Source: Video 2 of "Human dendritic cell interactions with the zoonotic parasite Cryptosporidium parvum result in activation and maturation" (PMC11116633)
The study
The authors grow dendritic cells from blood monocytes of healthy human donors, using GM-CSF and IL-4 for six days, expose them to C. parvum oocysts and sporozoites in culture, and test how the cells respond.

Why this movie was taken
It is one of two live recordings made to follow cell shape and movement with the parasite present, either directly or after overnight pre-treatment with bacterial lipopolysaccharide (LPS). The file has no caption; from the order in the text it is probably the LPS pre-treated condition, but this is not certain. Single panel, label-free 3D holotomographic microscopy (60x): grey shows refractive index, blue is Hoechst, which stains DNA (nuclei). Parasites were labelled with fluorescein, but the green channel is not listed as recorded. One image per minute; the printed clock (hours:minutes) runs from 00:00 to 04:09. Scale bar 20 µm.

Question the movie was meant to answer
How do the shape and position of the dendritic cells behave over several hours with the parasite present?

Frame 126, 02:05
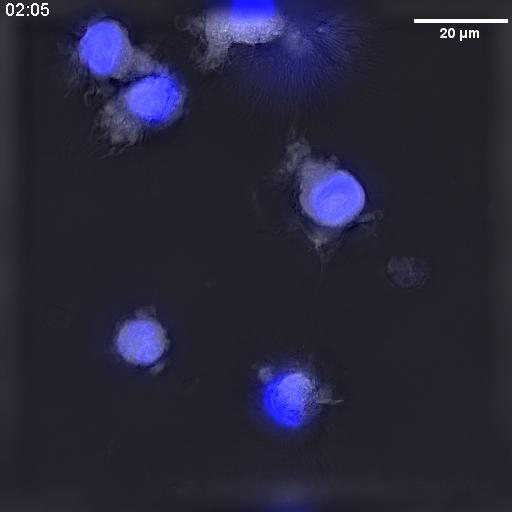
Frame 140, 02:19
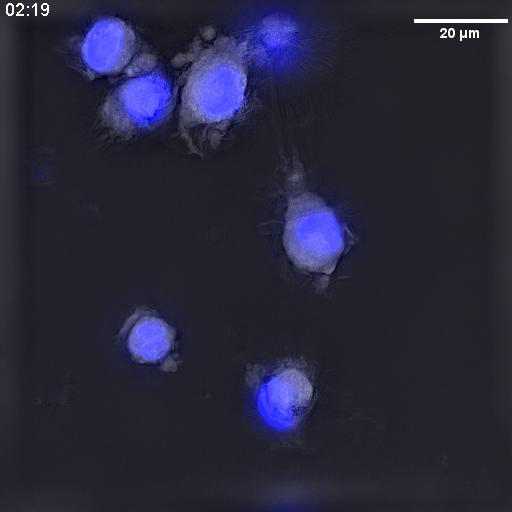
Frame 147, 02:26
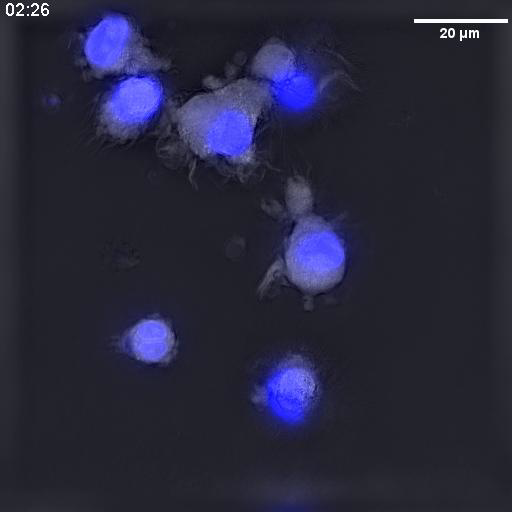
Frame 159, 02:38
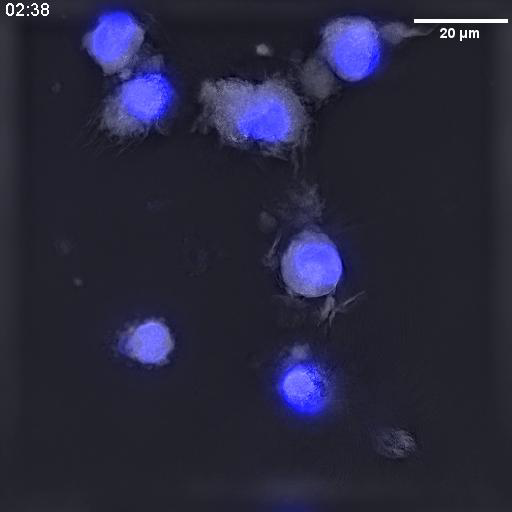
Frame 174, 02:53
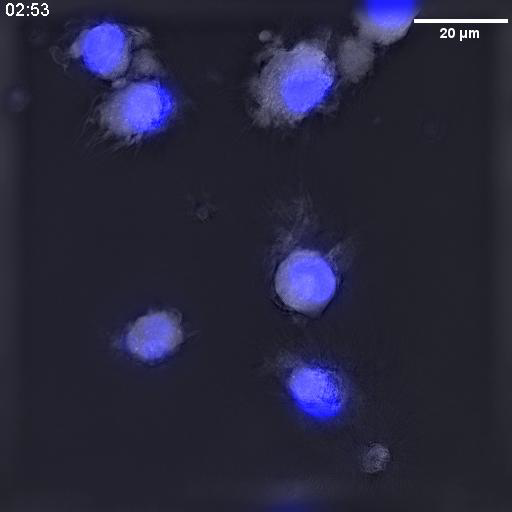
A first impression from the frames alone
A fibrous membrane patch stays anchored for two hours and keeps aligned strands with a distant cell. Seen: the middle cell's stalk (02:05) becomes a knob (02:24) and then a radial fibrous veil that stays nearly in place while the nucleus swings about 9 µm to one side. Fine strands run from it toward the leader in many frames up to 04:09, and the leader's rear fibres lie along the same line at 03:12, 03:40–03:54 and 04:09. Known: migrating cells leave retraction fibres, and dendritic cells can form membrane nanotubes. Inference: the patch may be a lasting adhesion or membrane-exchange site, because retraction fibres left by one passage would not obviously be renewed from both ends. Continuity of any single strand is unproven.

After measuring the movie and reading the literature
Threads still join immune cells after they separate
In both separations that could be followed in one movie, human dendritic cells that had touched moved apart but stayed joined by very thin threads, in one case on and off for about two hours; this looks like the known way cells draw out membrane tethers as they part.

Dendritic cells here touch, cluster and pull apart. Does one cell keep a fibrous foot tied to a departed neighbour?

Limits first. This is one pair in one movie, with one further separation that also shows strands (2 of 2 that could be followed). Membrane identity, tension, height above the dish and transfer cannot be tested in this label-free view. Video 1 shows no equivalent, including one cell that leaves its neighbours without strands.

The structures are real. When the middle cell leaves the cluster at about 02:02 it trails a stalk with thin strands already running to its former partners. The stalk becomes a knob, then a radial fibrous foot. The foot is not strictly anchored: it shifts about 7 µm over frames 151-239, about 3 µm of that after frame 183. The nucleus moves 13 µm, mostly before 03:04; later both move alike.

Against empty strips, a strand path from leader to foot is continuous in 58 of 76 frames, though a stricter fixed-row test passes in only 18. A harder control uses the leader's own fibre fan at other bearings: the foot direction is above the control 95th percentile in 59 of 72 frames (controls 0, 11, 0), but above the control maximum in only 27. The strands fade around frames 203-217 and return, which may be breakage and renewal or only focus. Only some of the leader's fibres point at the foot.

Are they fibres left on the dish? In the earlier separation the strand line swings from 22-31 to 49-55 degrees within about ten minutes, its middle moving about 13 µm sideways. Fibres stuck along the dish would not do that, though one-minute sampling cannot follow a single strand. The late strands tilt in a graded way with the leader, but this does not survive allowing for time. Their suspension is therefore inferred.

The plainest account, about 65% likely, is membrane tethers drawn out as touching cells part, held by an ordinary trailing foot. Reviews of nanotubes in macrophages and dendritic cells describe this mechanism, and it is the usual route in live Vero cells. Nothing shows renewal from both ends; the strands begin at contact. Membrane exchange is untested.

The source paper uses the videos for motility and mentions veils only in general. Its Figure 1A shows such fibrous feet with and without parasite, so no parasite effect is implied.

Verdict: a clear label-free example of a known behaviour; what is new is one long record from a trailing foot.

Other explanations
1) Retraction fibres lying on the dish, two sets that happen to line up (about 0.22): for it, both cells have broad fibre fans, lower strand segments hardly move sideways, the pivot test fails with time included, and the patch corridor is above the control maximum in only 27 of 72 frames; against it, the excess over the leader's own fan and the early sideways sweep. 2) Fresh filopodia from both ends that reconnect, the first reader's idea (about 0.08): the strands do fade around frames 203-217 and return at 221-237, but focus or compression could do this; no growing or meeting tips were seen. 3) Reconstruction streaks or compression blocks (about 0.03-0.05): radial streaks occur at frames 118-130, but spread all round a cell, whereas the strands end on fibre bases and exceed equal corridors at other bearings.

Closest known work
Nearest: PMC5788888 (opened), review of nanotubes in macrophages and dendritic cells, which describes 'cell dislodgement': touching cells separate still joined by a membrane thread. Same mechanism; no fibrous foot and no label-free record over hours in the passages read. PMC5357912 (opened): nanotubes drawn out as touching Vero cells part are 95% of cases in uninfected cells. PMC7933571 (opened): LPS and other microbial stimuli induce nanotube webs in human monocytes; cites nanotubes in monocyte-derived dendritic cells. PMC13275350 (opened): CD40L-induced nanotube networks in monocyte-derived dendritic cells, citing Zaccard 2015 (not opened). PMC8868603 (opened): nanotubes counted in such cells with HIV. PMC13237313 (opened): review of formation modes. Left as new: one label-free example in which strands run from a trailing foot for about two hours.

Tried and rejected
Pivot test of the late strands: graded, but not robust to time. Strand strength against distance: rho -0.38, weaker when far, not separable from focus. Strict fixed-row continuity: only 18 of 76 frames. Control maximum with the leader's own fan: only 27 of 72. Lower-right fibrous patch, frames 158-250, viewed as a possible cell-free anchored relic: it moves and changes shape, so not used. Kymographs show bands but not single strands. Frame averages blur the strands. Third cell's exit: no completed separation. Video 1: no strands.

